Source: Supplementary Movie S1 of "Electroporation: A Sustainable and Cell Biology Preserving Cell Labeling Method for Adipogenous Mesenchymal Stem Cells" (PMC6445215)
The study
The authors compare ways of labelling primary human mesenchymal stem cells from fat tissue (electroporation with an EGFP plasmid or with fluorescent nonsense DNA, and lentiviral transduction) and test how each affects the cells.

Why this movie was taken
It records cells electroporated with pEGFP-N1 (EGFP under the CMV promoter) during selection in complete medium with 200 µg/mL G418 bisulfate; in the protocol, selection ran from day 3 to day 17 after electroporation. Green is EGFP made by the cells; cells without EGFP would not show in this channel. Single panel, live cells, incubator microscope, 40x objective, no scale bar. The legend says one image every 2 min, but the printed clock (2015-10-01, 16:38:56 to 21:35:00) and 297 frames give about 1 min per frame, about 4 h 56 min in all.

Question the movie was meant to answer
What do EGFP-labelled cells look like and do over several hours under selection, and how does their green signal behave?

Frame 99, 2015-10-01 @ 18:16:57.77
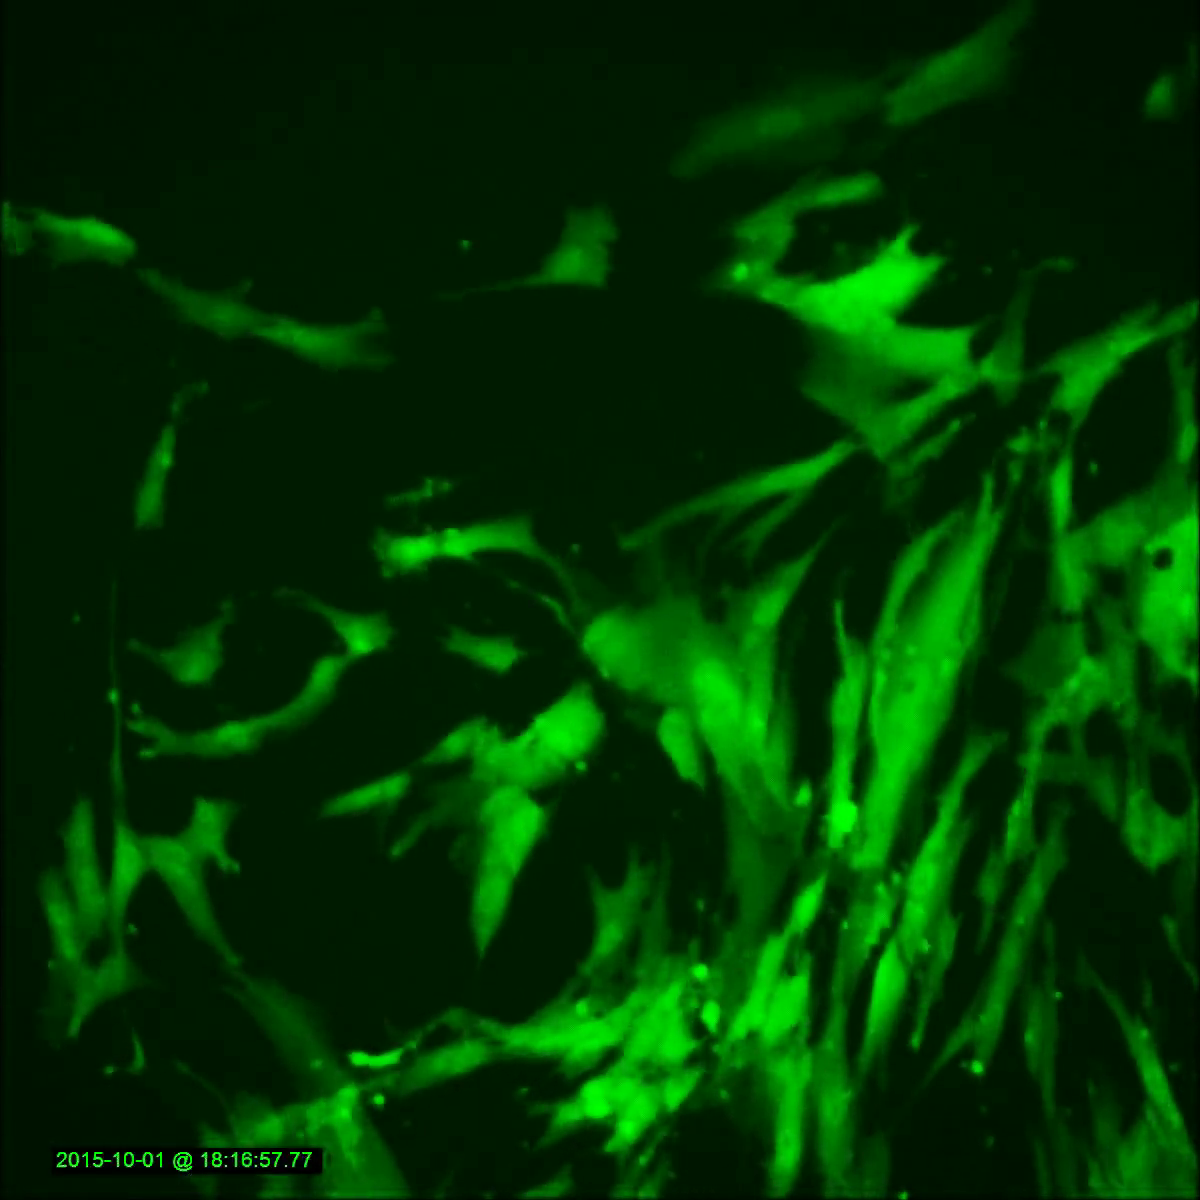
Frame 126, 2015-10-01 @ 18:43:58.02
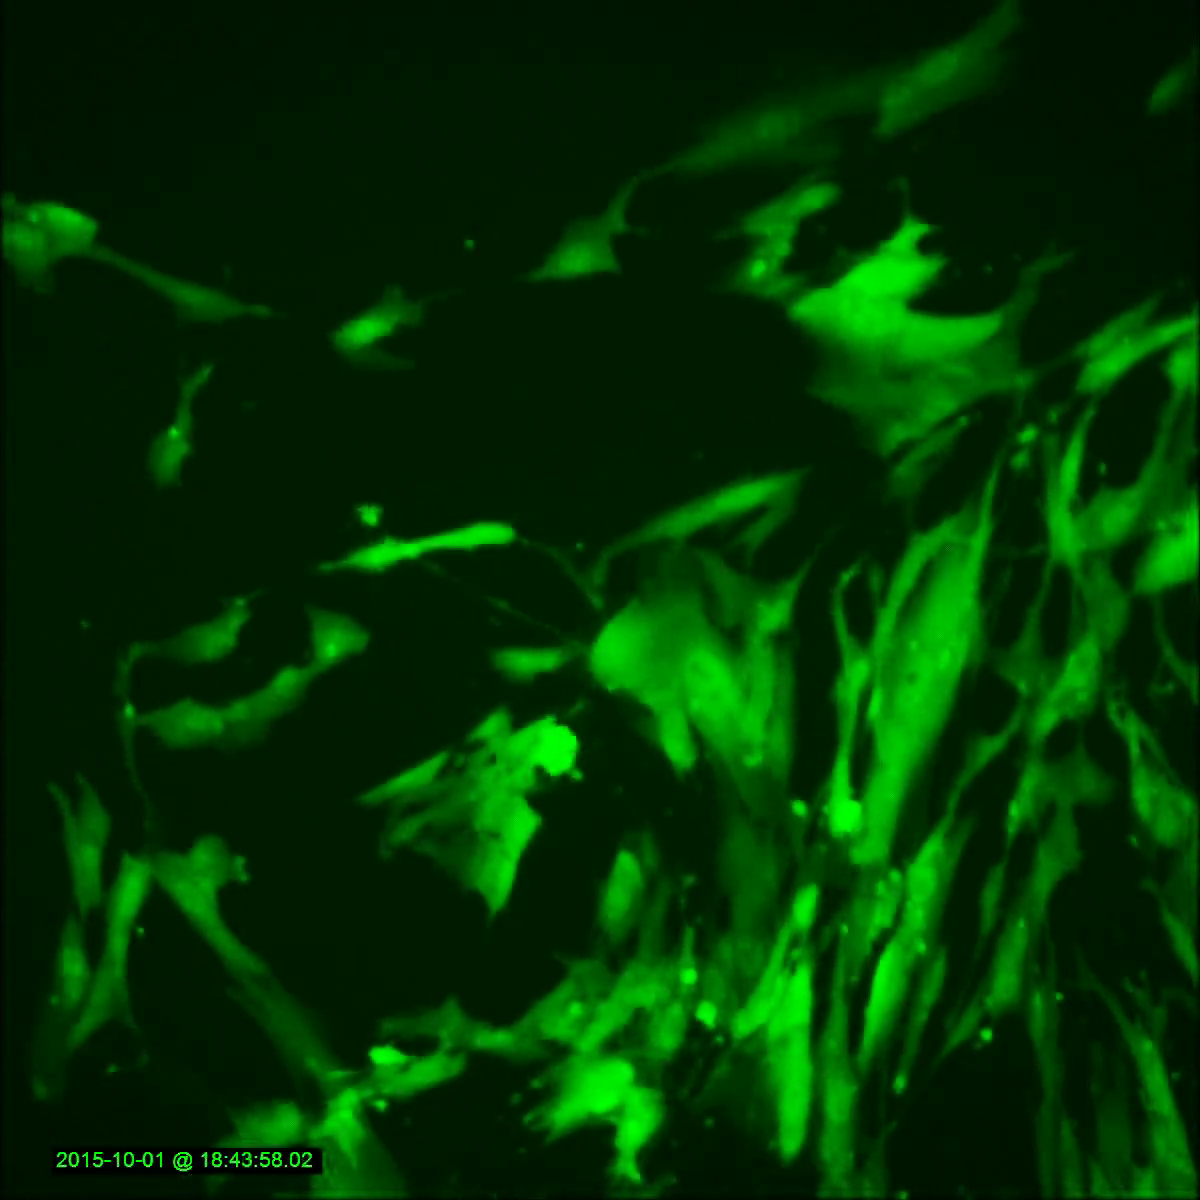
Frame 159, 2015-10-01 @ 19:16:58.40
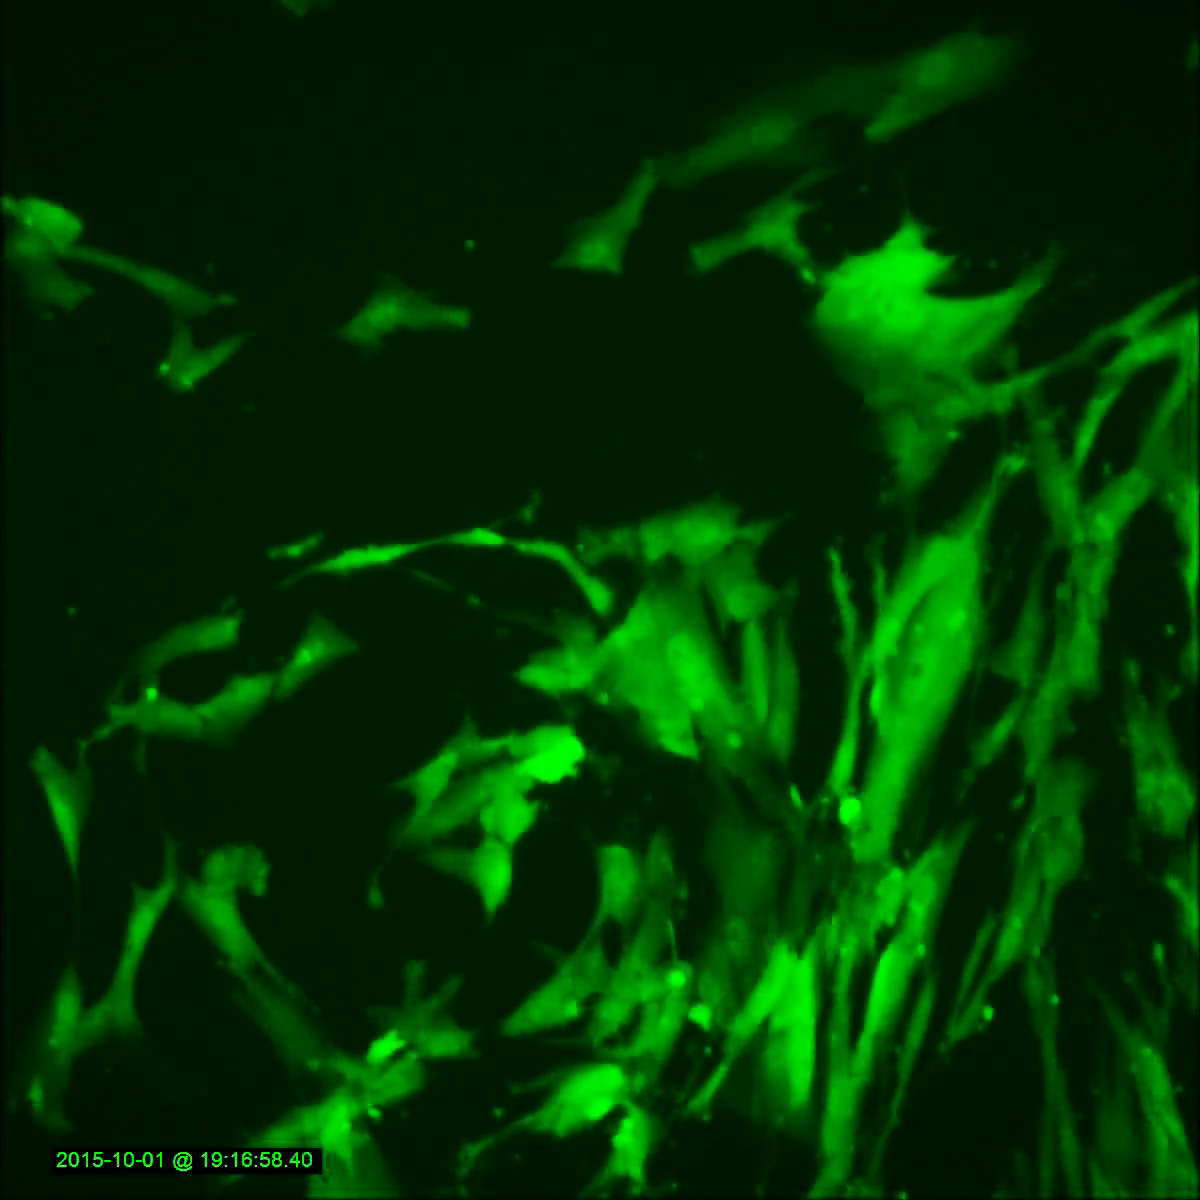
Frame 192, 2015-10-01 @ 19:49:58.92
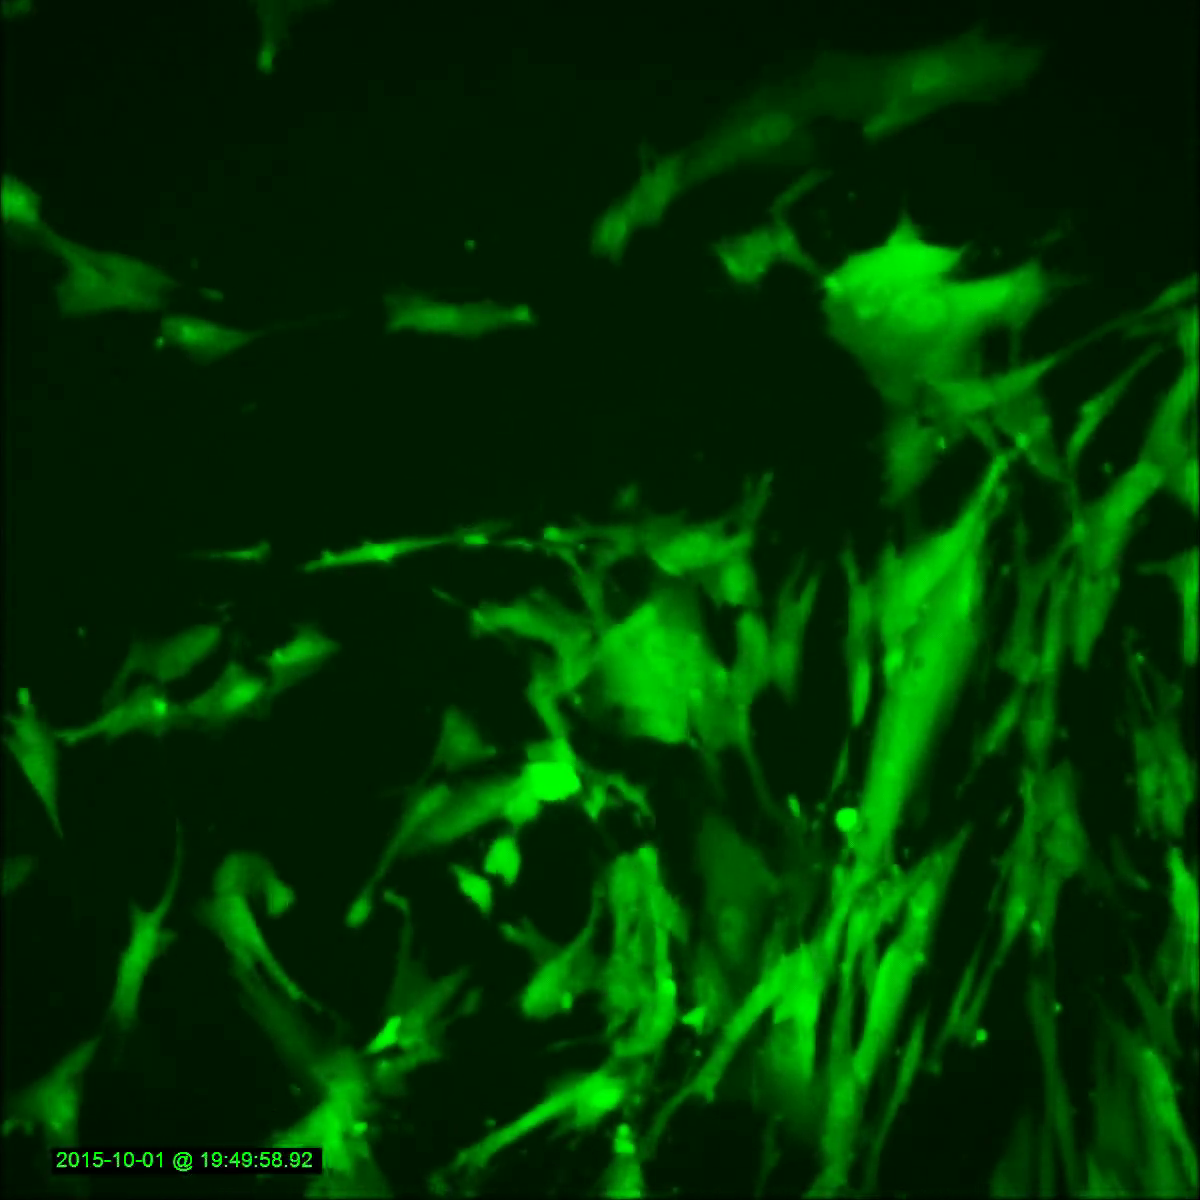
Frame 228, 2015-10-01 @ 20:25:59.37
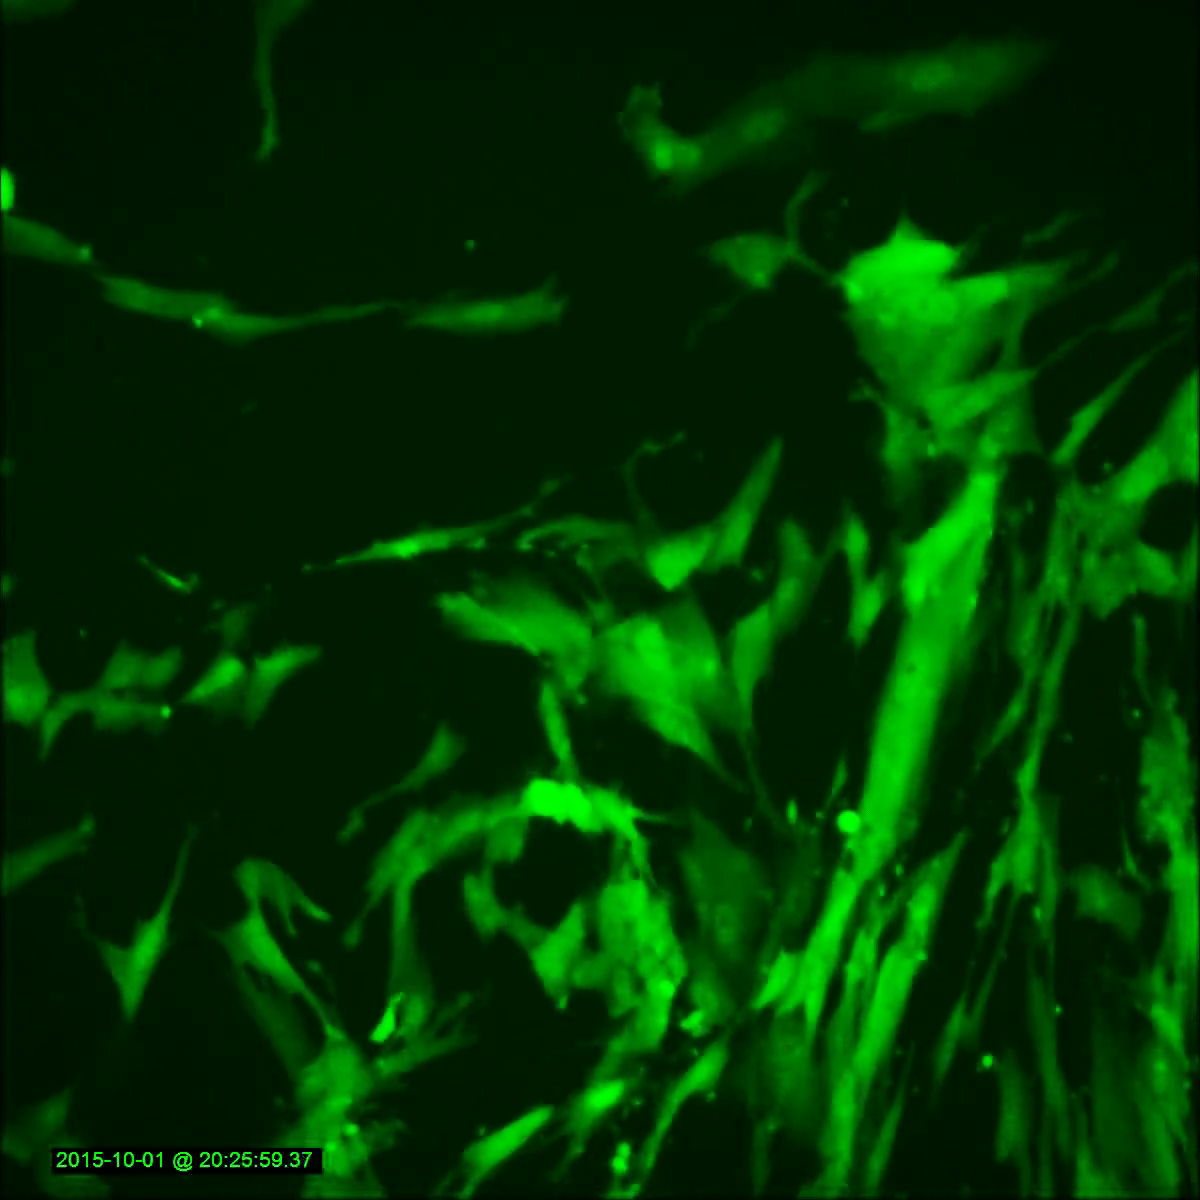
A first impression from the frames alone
A pioneer cell seems to go out and return, moving its cytoplasm back along the tether it kept to the bundle. Read together, the notes on the bundle-edge cell, the cytoplasm-shifting spindle and the beaded, later forked spindle probably describe one cell. It moves onto open substrate (about frames 85-126) as a bright spindle still tied by fine strands. From about frames 144-161 its bright outer end shrinks while the strand toward the bundle fills and a bulge appears at the cluster end. Its former front is then a thin, beaded tail (about frames 187-220), which retracts until a compact knob remains near the cluster (about frames 280-297). Tails are known to recoil during fibroblast migration. Here the body seems to follow the retained rear while the front is given up, so a lasting rear contact may act as a return path. The shared identity and the mechanism are inferences.

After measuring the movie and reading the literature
Cell contents shift back along a tether
In one event in one movie, part of the green signal of a stem cell that had stretched out from a dense group moved into the strand still tying it to the group, while its outer part stayed outside and was later pulled in by a different arm; whether this is one cell or two cannot be told.

What cannot be tested comes first: there is no nuclear or membrane marker, so one cell and two touching cells cannot be separated, and the event was seen once (1 event in 1 movie; 0 of 2 other movies, neither with a dense free edge).

At the edge of the bundle a bright EGFP cell extends onto open substrate and leaves two thin strands behind it. As it goes out, signal falls in the strand region and inner body and rises in the outer part, with a constant sum (818 to 816 thousand grey units, frames 90-120). This fits ordinary body translocation with a retained tail.

Then part of the signal goes back. Between frames 138 and 166 the inner bulge loses 188 thousand units and the tether gains 213 thousand, in step to within about a frame. The total changes by +2.5% on the path, but falls 8% in fixed regions over frames 130-170, and the tether gains faster than the bulge loses (slope 1.38), so a small contribution from the bundle end is possible. From frame 146 a neck joins the two, thicker at 154 and thinner by 170. Neighbours show no focus step, although the spindle itself loses sharpness as it thins. A real shift of green material into the tether is the best reading, at about 85%.

The larger story of a cell going home along its tether is contradicted. The outer end is not the source. The outer lump moves outward or holds still during the shift, and is later pulled in along a different arm to a knob about 168 px from the tether root. The old tether empties and ends as beads. Brightness does not locate the nucleus, because the inner bulge is the brighter part over about frames 128-152; a nucleus in the returning part remains possible.

Two cells are a strong rival (about 35%): a dark seam splits the spindle at frames 95-121, and paired lumps are seen at 42-60. After frame 170 the tether's content cannot be followed, since the adjacent lobe gains far more than the tether loses.

The passages read and Figs 2 and 5 do not report this. Fig. 2A appears to use this field as '3 days after electroporation', so selection is uncertain. Reversal and retracing are known in patterned single cells. What remains is one measured example of a known kind, with cause untested.

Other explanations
(1) Two overlapping cells, about 35%: the inner one goes out behind the outer one and returns along the strand; the outer one stays and later retracts by another arm. For: paired lumps with a seam, frames 42-60 and 94-121; outer signal nearly flat while the bulge leaves. Against: the seam fades by about frame 124 and a thread persists. Not excluded; this is one of the first reader's own refuting outcomes.
(2) A bundle cell pushes a process over the strand while the bulge thins, about 12%. For: a faint process at the bundle end from about frames 119-138, tether brightest at the bundle end, tether gain above bulge loss. Against: matched timing and near-conserved total.
(3) Focus, gain or bleaching, about 3%. For: spindle sharpness falls. Against: neighbours show no step.
(4) Later fate, separate question: after frame 170 the tether region loses about 120 thousand units while the adjacent left lobe gains about 444 thousand (frames 170-205). Most of that gain cannot come from the tether; transfer, fusion, overlap or re-entry cannot be told apart.

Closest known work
Nearest opened: PMC8257581 (passages): isolated MDCK cells on printed tracks reverse and retrace visited ground through footprints. Same: going out and back over visited ground. Differs: epithelial, patterned, substrate memory, not a retained strand to a cell group.
PMC7153896 (passages): single MDA-MB-231 cells on microlanes compact, repolarise and reverse. Same: polarity reversal. Differs: whole-cell movement by nucleus tracking.
PMC7477119 (passages): cancer cells tethered to osteogenic or mesenchymal stem cells are dragged. Same: a tether to another cell. Differs: two cell types, tether leads the movement.
Search results only, not opened: PMC4361054, PMC7614879, PMC6391022.
Left as new: only a quantified single example in a mesenchymal stem cell culture of a partial signal shift into a retained strand; no such measurement was found in the 9 searches made, which is not proof of absence.

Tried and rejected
Whole-cell return along the tether: contradicted by the outer lump's route. Outer end as source of the tether signal: it changes -2% on the path and -4% in fixed regions, frames 145-170. Tether feeding the left lobe: gain far too large. Using the brightest spot as the nucleus: dropped, the inner bulge is brighter over about frames 128-152. Automatic tip and object size: the object merges with neighbours from frame 148 (area jumps) and the tip is wrong at 172 and from about 196 on. Path totals after about frame 180: not used as a conservation test, because the object leaves the fixed path.

